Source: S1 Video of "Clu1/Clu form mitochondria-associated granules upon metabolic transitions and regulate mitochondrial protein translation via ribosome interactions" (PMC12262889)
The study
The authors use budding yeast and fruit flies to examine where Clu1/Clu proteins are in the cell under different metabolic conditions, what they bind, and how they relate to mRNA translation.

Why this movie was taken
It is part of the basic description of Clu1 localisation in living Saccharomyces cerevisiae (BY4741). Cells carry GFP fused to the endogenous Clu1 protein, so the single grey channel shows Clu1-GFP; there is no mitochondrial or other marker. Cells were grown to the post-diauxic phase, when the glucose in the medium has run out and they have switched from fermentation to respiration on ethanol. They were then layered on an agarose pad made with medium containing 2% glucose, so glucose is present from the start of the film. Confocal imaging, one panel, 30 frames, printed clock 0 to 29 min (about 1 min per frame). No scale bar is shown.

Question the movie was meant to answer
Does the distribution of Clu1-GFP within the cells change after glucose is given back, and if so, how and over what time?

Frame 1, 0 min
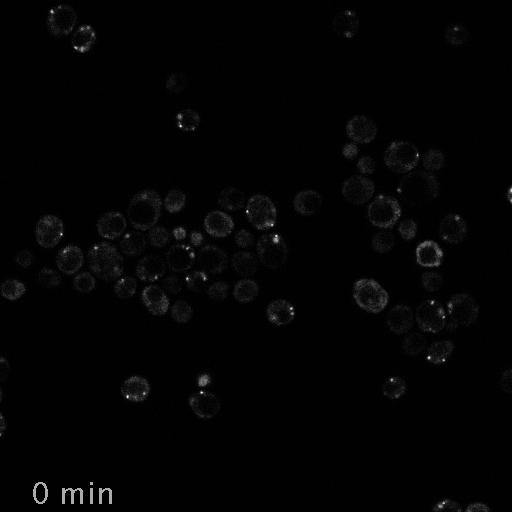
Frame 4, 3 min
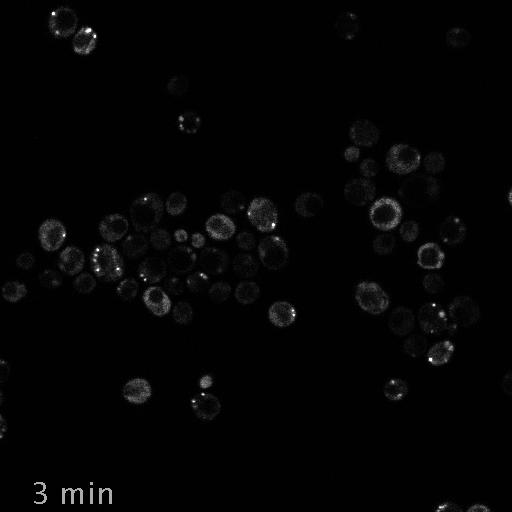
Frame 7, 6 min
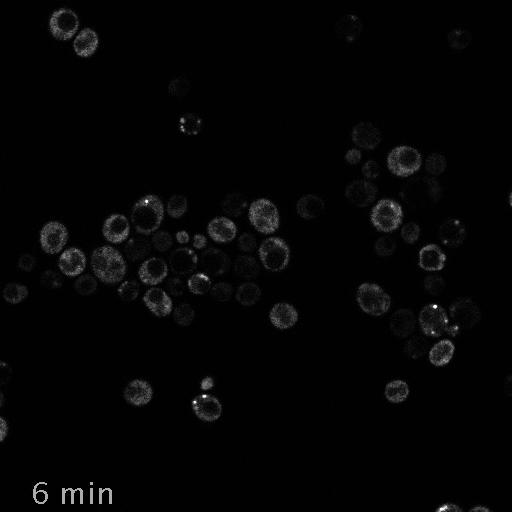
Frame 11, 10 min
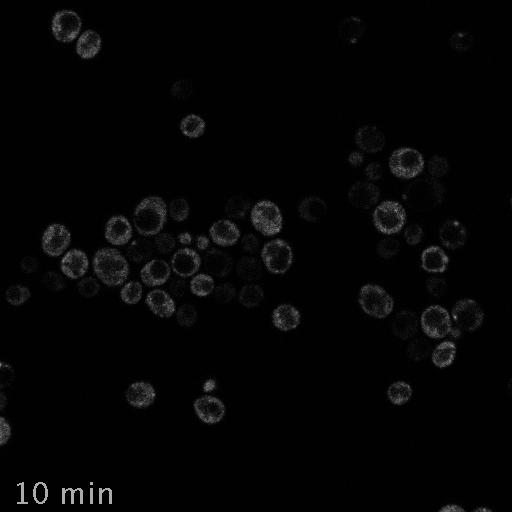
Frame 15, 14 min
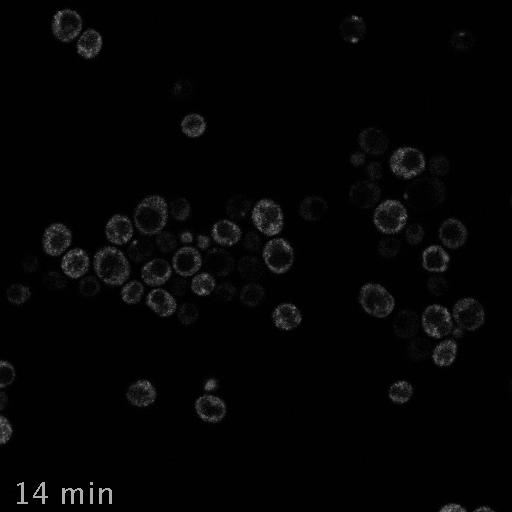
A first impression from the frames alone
Cell-wide GFP brightening precedes dissolution, and the foci brighten with the cytoplasm. Seen: cells whose foci later vanish first become brighter throughout over about 2-3 min, with foci and cytoplasm rising together. Some cells with no visible foci, such as the bright oval cells of the main cluster, brighten too. Released Clu1 alone cannot explain this, because foci feeding the cytoplasm should dim as it rises. Established: cytosolic pH recovers when starved yeast are refed, and GFP emission depends on pH. Inference: the brightening may report intracellular pH or a similar cell-wide change, so each cell carries an accidental clock of its metabolic restart, and dissolution follows at a later threshold. A focus shift or some release may still contribute.

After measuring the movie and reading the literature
Refed yeast brighten before most Clu1 clumps dissolve
In one film of yeast given sugar again, 27 of 40 measured cells became about 2.5 times brighter throughout, each at its own time, and in 19 of 23 cells with clear Clu1 clumps the clumps vanished only after this rise was half done; recovery of the cell's internal pH acting on the GFP tag is the likely cause but was not measured.

The test that would settle the cause, a pH-stable tag or a free-GFP control, cannot be run on this film. What follows separates what is seen from what is inferred.

When post-diauxic yeast are given glucose, the paper reports that Clu1-GFP foci dissipate and the protein becomes diffuse. The film shows an earlier step. In 27 of 40 measured cells the whole in-plane signal, foci included, rose by a median 2.5-fold in about 2.3 minutes, with onsets spread over some 12 minutes. Ten dim neighbours and two bright cells stayed flat or faded, and one bud rose only 1.2-fold.

The foci are usually still there. With a rule not tied to the rise, they were lost after half-rise in 19 of 23 cells and present at half-rise in 20. Measured at a fixed time, they were brighter at half-rise than at onset in 18 of 23; an earlier maximum-based control was weaker (p=0.09). Two cells, c20 and c46, lost their foci early and c32 at about half-rise. The lag looks constant only under rules anchored to the rise, so I do not claim it.

Release from foci does not easily explain this: total signal climbs while foci persist, gain does not depend on how much signal was in foci, and two cells without clear foci doubled. Focus drift is opposed by asynchrony, flat neighbours and unchanged outline.

The likeliest cause is ordinary. The tag is GFP(S65T), and yeast cytosol becomes less acid on refeeding. In the same strain background a published sfGFP fusion varied through starvation and refeeding while a pH-stable GFP did not, and cells at diauxic shift under agarose show unsynchronised pH changes after glucose. The gain would need a start near pH 5.8, below the 6.9 reported for well-adapted cells. That mismatch, with no pH measurement and an unknown display curve, keeps the likelihood near 0.7.

Fig 1D shows the same field with the brightening visible but unplotted; Fig 2, S1, S2 and S4 add no refeeding trace.

So the observation holds for most cells of one film; the pH reading is well motivated but unproven; a pH threshold for dissolution is unsupported, since foci also go when ethanol is removed. What remains new is the order. The practical lesson is that brightness here should not be read as amount of diffuse Clu1.

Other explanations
1. Release from foci alone, including foci out of plane (about 0.12 as main cause). For: single plane; foci did fade by half-rise in c20 and c46 and were falling in c32. Against: total including foci rises while foci persist in 20 of 23; gain does not track in-plane focus fraction (rho -0.13, n=27); moving all protein from a spherical shell to the full volume would lift an equatorial slice about 1.5-fold on average (my geometry; a vacuole makes it uncertain). Partial contribution likely.
2. Focus shift (under 0.05). Against: onsets minutes apart, 12 of 12 control cells flat or falling, radius unchanged.
3. New protein or GFP maturation (about 0.03). Against: 2.3 min rise, then plateau. S2 Fig tests azide, not refeeding, so it does not settle this.
4. Another change in GFP brightness, e.g. crowding, volume, redox (about 0.08). Not excluded.
5. Laser or display artefact (under 0.02). Against: simultaneous control cells decline.
Whether pH causes dissolution is untested; foci also dissipate when ethanol is removed (Fig 1E), where no pH rise is expected, so alkalinisation is probably not necessary.

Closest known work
PMC4914982 (opened) is nearest: BY4741, glucose removal and re-addition, sfGFP fusion signal varies and pH-stable GFP does not. It differs in using mid-log cells starved 30 min, flow cytometry and Vph1, with no condensate.
PMC5654966 (opened): diauxic-shift cells under agarose given glucose, unsynchronised cytosolic pH changes; no condensate.
PMC8594939 (opened): single-cell pH 6.9 or 5.8 around the diauxic shift, granule mobility; entry into quiescence, not refeeding order.
PMC4011332 (opened): Gln1 filaments dissolve on average 18 min after nutrients.
PMC7449696 (opened): single-cell pH recovery precedes Ssa4 induction after heat shock.
PMC11920827 (opened): proteasome condensates dissolve within minutes of glucose recovery.
PMC4811765 and PMC6516148, opened: pH falls on starvation.
Left as new: only the order in single cells for Clu1, brightening first and focus loss after half-rise in 19 of 23, in one film.

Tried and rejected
Watershed merged cells, so discs were hand-seeded; one registration call failed. Rejected: focus shift; gain depending on in-plane foci; spatial wave of onset (rho 0.07); cell size setting onset (rho -0.11); dimmer cells being more acid. Withdrawn: a near-constant lag, since it weakens from SD 0.66-0.69 to 2.41 min when the loss rule is not tied to the rise. A claim that all foci outlast half-rise is also withdrawn (20 of 23).

